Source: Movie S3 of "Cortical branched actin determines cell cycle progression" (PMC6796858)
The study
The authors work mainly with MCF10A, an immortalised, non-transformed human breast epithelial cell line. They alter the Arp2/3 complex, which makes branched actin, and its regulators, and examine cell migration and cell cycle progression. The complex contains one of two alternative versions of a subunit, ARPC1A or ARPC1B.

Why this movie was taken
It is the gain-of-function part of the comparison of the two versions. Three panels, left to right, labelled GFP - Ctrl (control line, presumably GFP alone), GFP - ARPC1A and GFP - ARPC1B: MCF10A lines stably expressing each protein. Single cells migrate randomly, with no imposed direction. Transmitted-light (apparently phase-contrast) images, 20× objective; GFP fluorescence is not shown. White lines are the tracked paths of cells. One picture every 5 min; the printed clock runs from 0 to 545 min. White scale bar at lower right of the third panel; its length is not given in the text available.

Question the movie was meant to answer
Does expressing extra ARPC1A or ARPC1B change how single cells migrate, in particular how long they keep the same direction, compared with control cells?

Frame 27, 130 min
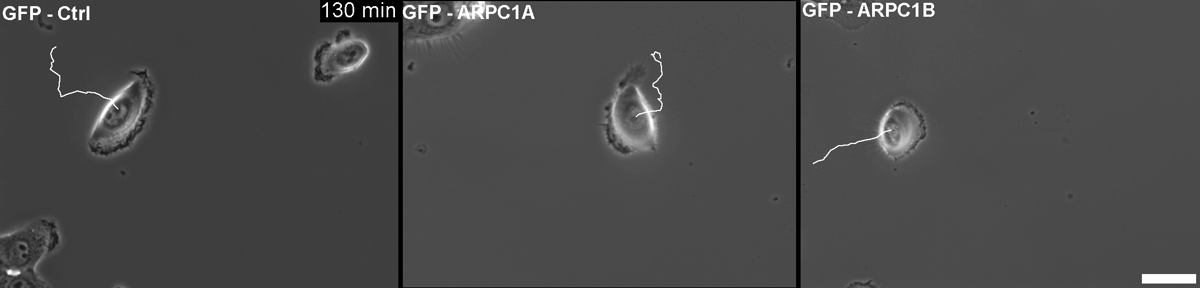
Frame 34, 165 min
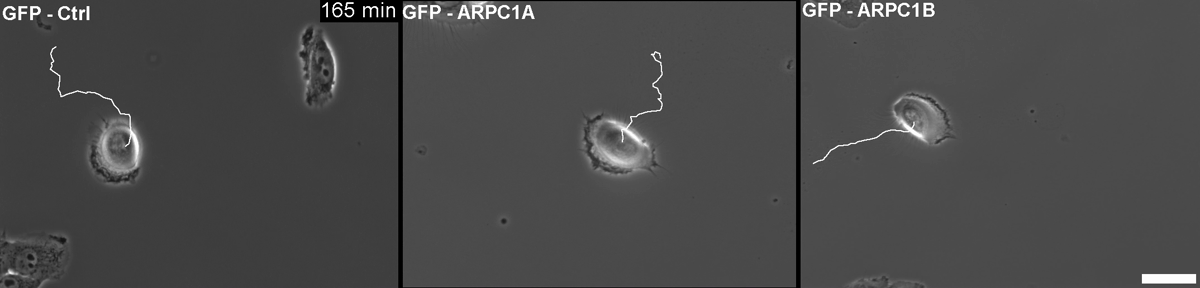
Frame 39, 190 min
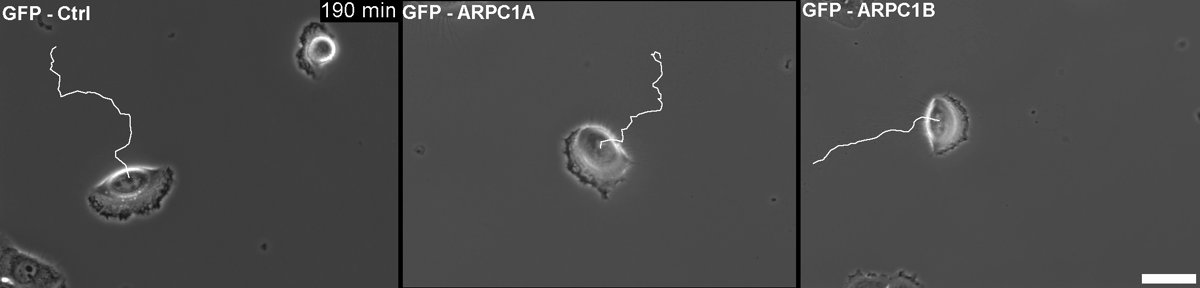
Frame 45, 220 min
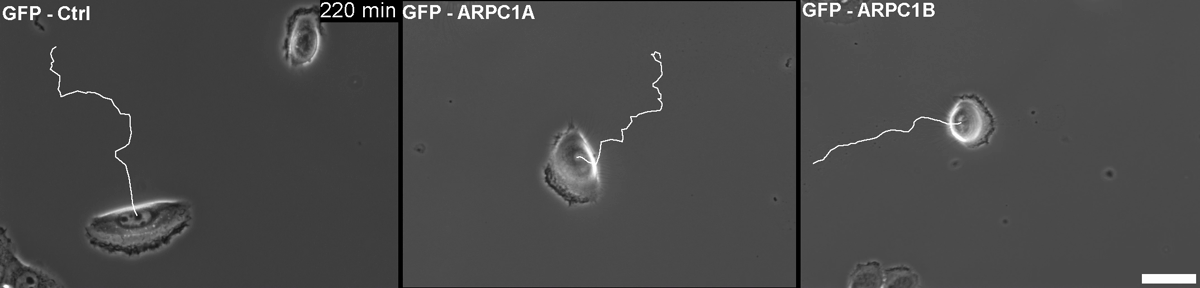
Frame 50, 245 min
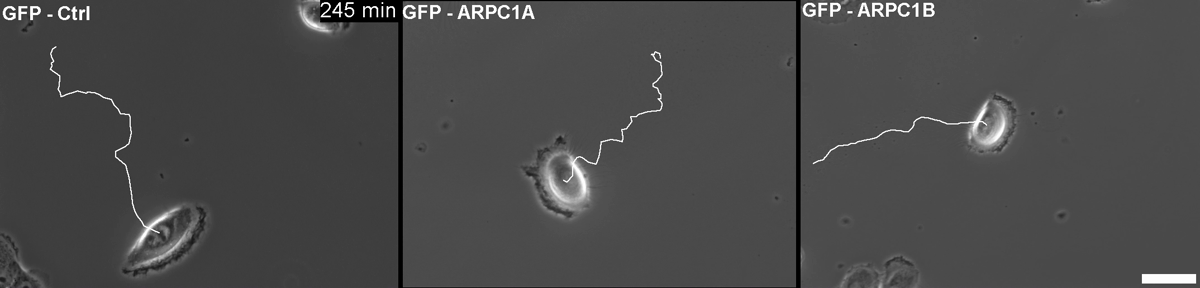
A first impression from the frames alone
The ARPC1A cell walks a staircase, its front alternating between two fixed headings about a right angle apart. Frames: from about 120 to 340 min the path is not randomly jagged. Steps to the left and steps downward alternate several times and sum to a fairly straight diagonal. The ruffling crescent alternates with them, lying on the left side (e.g. 215, 245, 280, 325 min) and then on the lower side (e.g. 230, 270, 295-310, 335 min), and each switch takes tens of minutes. A high local turn rate therefore coexists with longer-term directional memory. Established: alternating zigzag turning is described in Dictyostelium. Inference: two preferred protrusion sites may flank a stable hidden axis (nucleus-centrosome, rear adhesions or contractility), with the losing site recovering while the other is used. If so, extra ARPC1A would shorten the life of each front without erasing the polarity axis, and a 5 min persistence measure would score this cell as poor while an hour-scale one would not.

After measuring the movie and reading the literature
One ARPC1A cell zigzags with a 40-minute rhythm
For about three and a half hours one breast epithelial cell carrying extra ARPC1A swung its front left and right of a steady diagonal about every 40 minutes, a zigzag gait of a kind already described in amoebae and microglia; nothing here ties it to ARPC1A.

What cannot be tested comes first. Only one GFP-ARPC1A cell is shown in the paper's movies, so whether ARPC1A causes this behaviour is open; phase contrast shows no nucleus-centrosome axis and no Rac or Arp2/3 activity, so the mechanism is open too.

In that one cell the staircase is real. Over frames 25-69 it moved 103 um net along a 140 um path. Thirteen turns in a row alternate in sign, between legs pointing down (about 268 deg) and left (about 186 deg). Heading deviation correlates -0.71 with itself after 20 min and +0.75 after 40 min; shuffled-turn walks rarely match this (p = 0.006 for the named window, 0.010 with the window searched), but the p value would not survive correction for all 16 tracks. Segmenting the cell body gives the same rhythm, and the ruffle's angle follows the heading without lag (r = 0.76), though no null was run for that and the control cell gives 0.58. Drift is far smaller than the legs.

The description needs softening. The ruffle is one continuous crescent whose weight shifts, two fixed headings are not favoured over a smooth swing, and the rhythm is weak over the whole track, in which the cell later doubles back (net/path 0.10).

The interpretation is only partly supported. Direction is poorer at 10-20 min (mean cosine 0.60-0.62) than at 30 min (0.76). But 2 of 6 other tracks, esiCtrl and esiARPC1B, dip and recover as well. The GFP control cell swings weakly at about 45 min (p = 0.067), none of four Movie S2 tracks is rhythmic, and the single nominal hit among nine Movie S4 tracks is probably a tracking artefact. Turn alternation beats its null in 2 of 5 cells tested, ARPC1A and ARPC1B, and not in two controls or esiARPC1B. A rounding-spreading cycle as driver failed its null.

The paper reports lower persistence with ARPC1A, one value per cell, from an area measure over many lags. Alternation is not mentioned in what I read. The 'misleading 5 min measure' point is therefore overstated.

The kind is known: zigzag turning sustains direction in amoebae and microglia and is proposed for crawling cells generally, with alternating ruffle zones in microglia. MCF-10A walks are known to have two phases. What is left is one slow, wide example. Retracking the authors' cells in each line for a 40 min rhythm would decide whether ARPC1A matters.

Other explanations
1) Chance regularity picked by eye from a jagged track (about 15%). For: 16 tracks tested, so p = 0.01 does not survive correction across all; the window was chosen by eye from this same movie. Against: the window search is included in that p, 13 turns alternate in a row, and the body track agrees.
2) The first reader's model, that extra ARPC1A shortens each front's life but spares a hidden polarity axis (about 10%). For: cos(turn) dips to 0.60-0.62 at 10-20 min and recovers to 0.76 at 30 and 0.70 at 60 min, while the GFP control goes from 0.81 to 0.53. Against: the same dip and recovery appears in 2 of the 6 other S2/S3 tracks, one of them a control (esiCtrl 0.51 at 20, 0.85 at 60 min; esiARPC1B -0.18 at 15, 0.67 at 60 min). The 60 min values rest on fewer than ten turns. Wide turns are not special either (median 76 deg; esiCtrl 62, esiARPC1B 99). No axis marker; n = 1.
3) A rounding-spreading cycle drives the zigzag (about 8% as sole cause; may coexist). For: the halo oscillates (-0.65 at 15 min). Against: weak recurrence (0.26 at 40 min) and coupling to heading (0.44) below the shift null (0.54).
4) Stage drift or tracking jitter (about 2%): against it, the speck, the body track and the moving ruffle.

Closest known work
Nearest: PMC3110194 (opened, passages), Zigzag Turning Preference of Freely Crawling Cells. Microglia turn opposite to the previous turn, which raises long-range persistence; proposed as general to crawling cells; it also cites keratocyte bipedal oscillation. Same: alternating turns that keep a long-range direction. Differs: cell type, time scale, a statistical preference rather than a run of strict alternations.
PMC6705860 (opened, passages): microglia zigzag with an alternating active zone of peripheral ruffles; says zigzag extends to fibroblasts and keratocytes; about 2 min between turns. Same: ruffle zone follows the turns. Differs: about ten times faster, no Arp2/3 change.
PMC2835765 (opened, passages): MCF-10A alternates directional and re-orientation phases. Same cell line; no left-right alternation in the passages read.
PMC2358978, PMC2920832, PMC3310873 (not opened, abstracts only): Dictyostelium alternation, and an excitable cortex with memory, close to the first reader's mechanism.
Left as new: one slow (about 40 min), wide (about 80 deg) example in one MCF10A cell.

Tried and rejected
The first three tip-extraction attempts failed and were replaced in a check. Turn-to-turn correlation at a 5 min lag is uninformative (-0.07 for ARPC1A, -0.36 for control, probably pixel noise); at 15 and 20 min it is -0.52 and -0.49 for ARPC1A, and also -0.43 at 15 min for esiARPC1B. Two-heading mixture not favoured. Rounding cycle as driver not significant. S4 nuclear tracks are a weak control: some lie on the drawn line or come from a nearly immobile cell. Searches for fibroblast pivoting between lamellipodia found no matching paper.

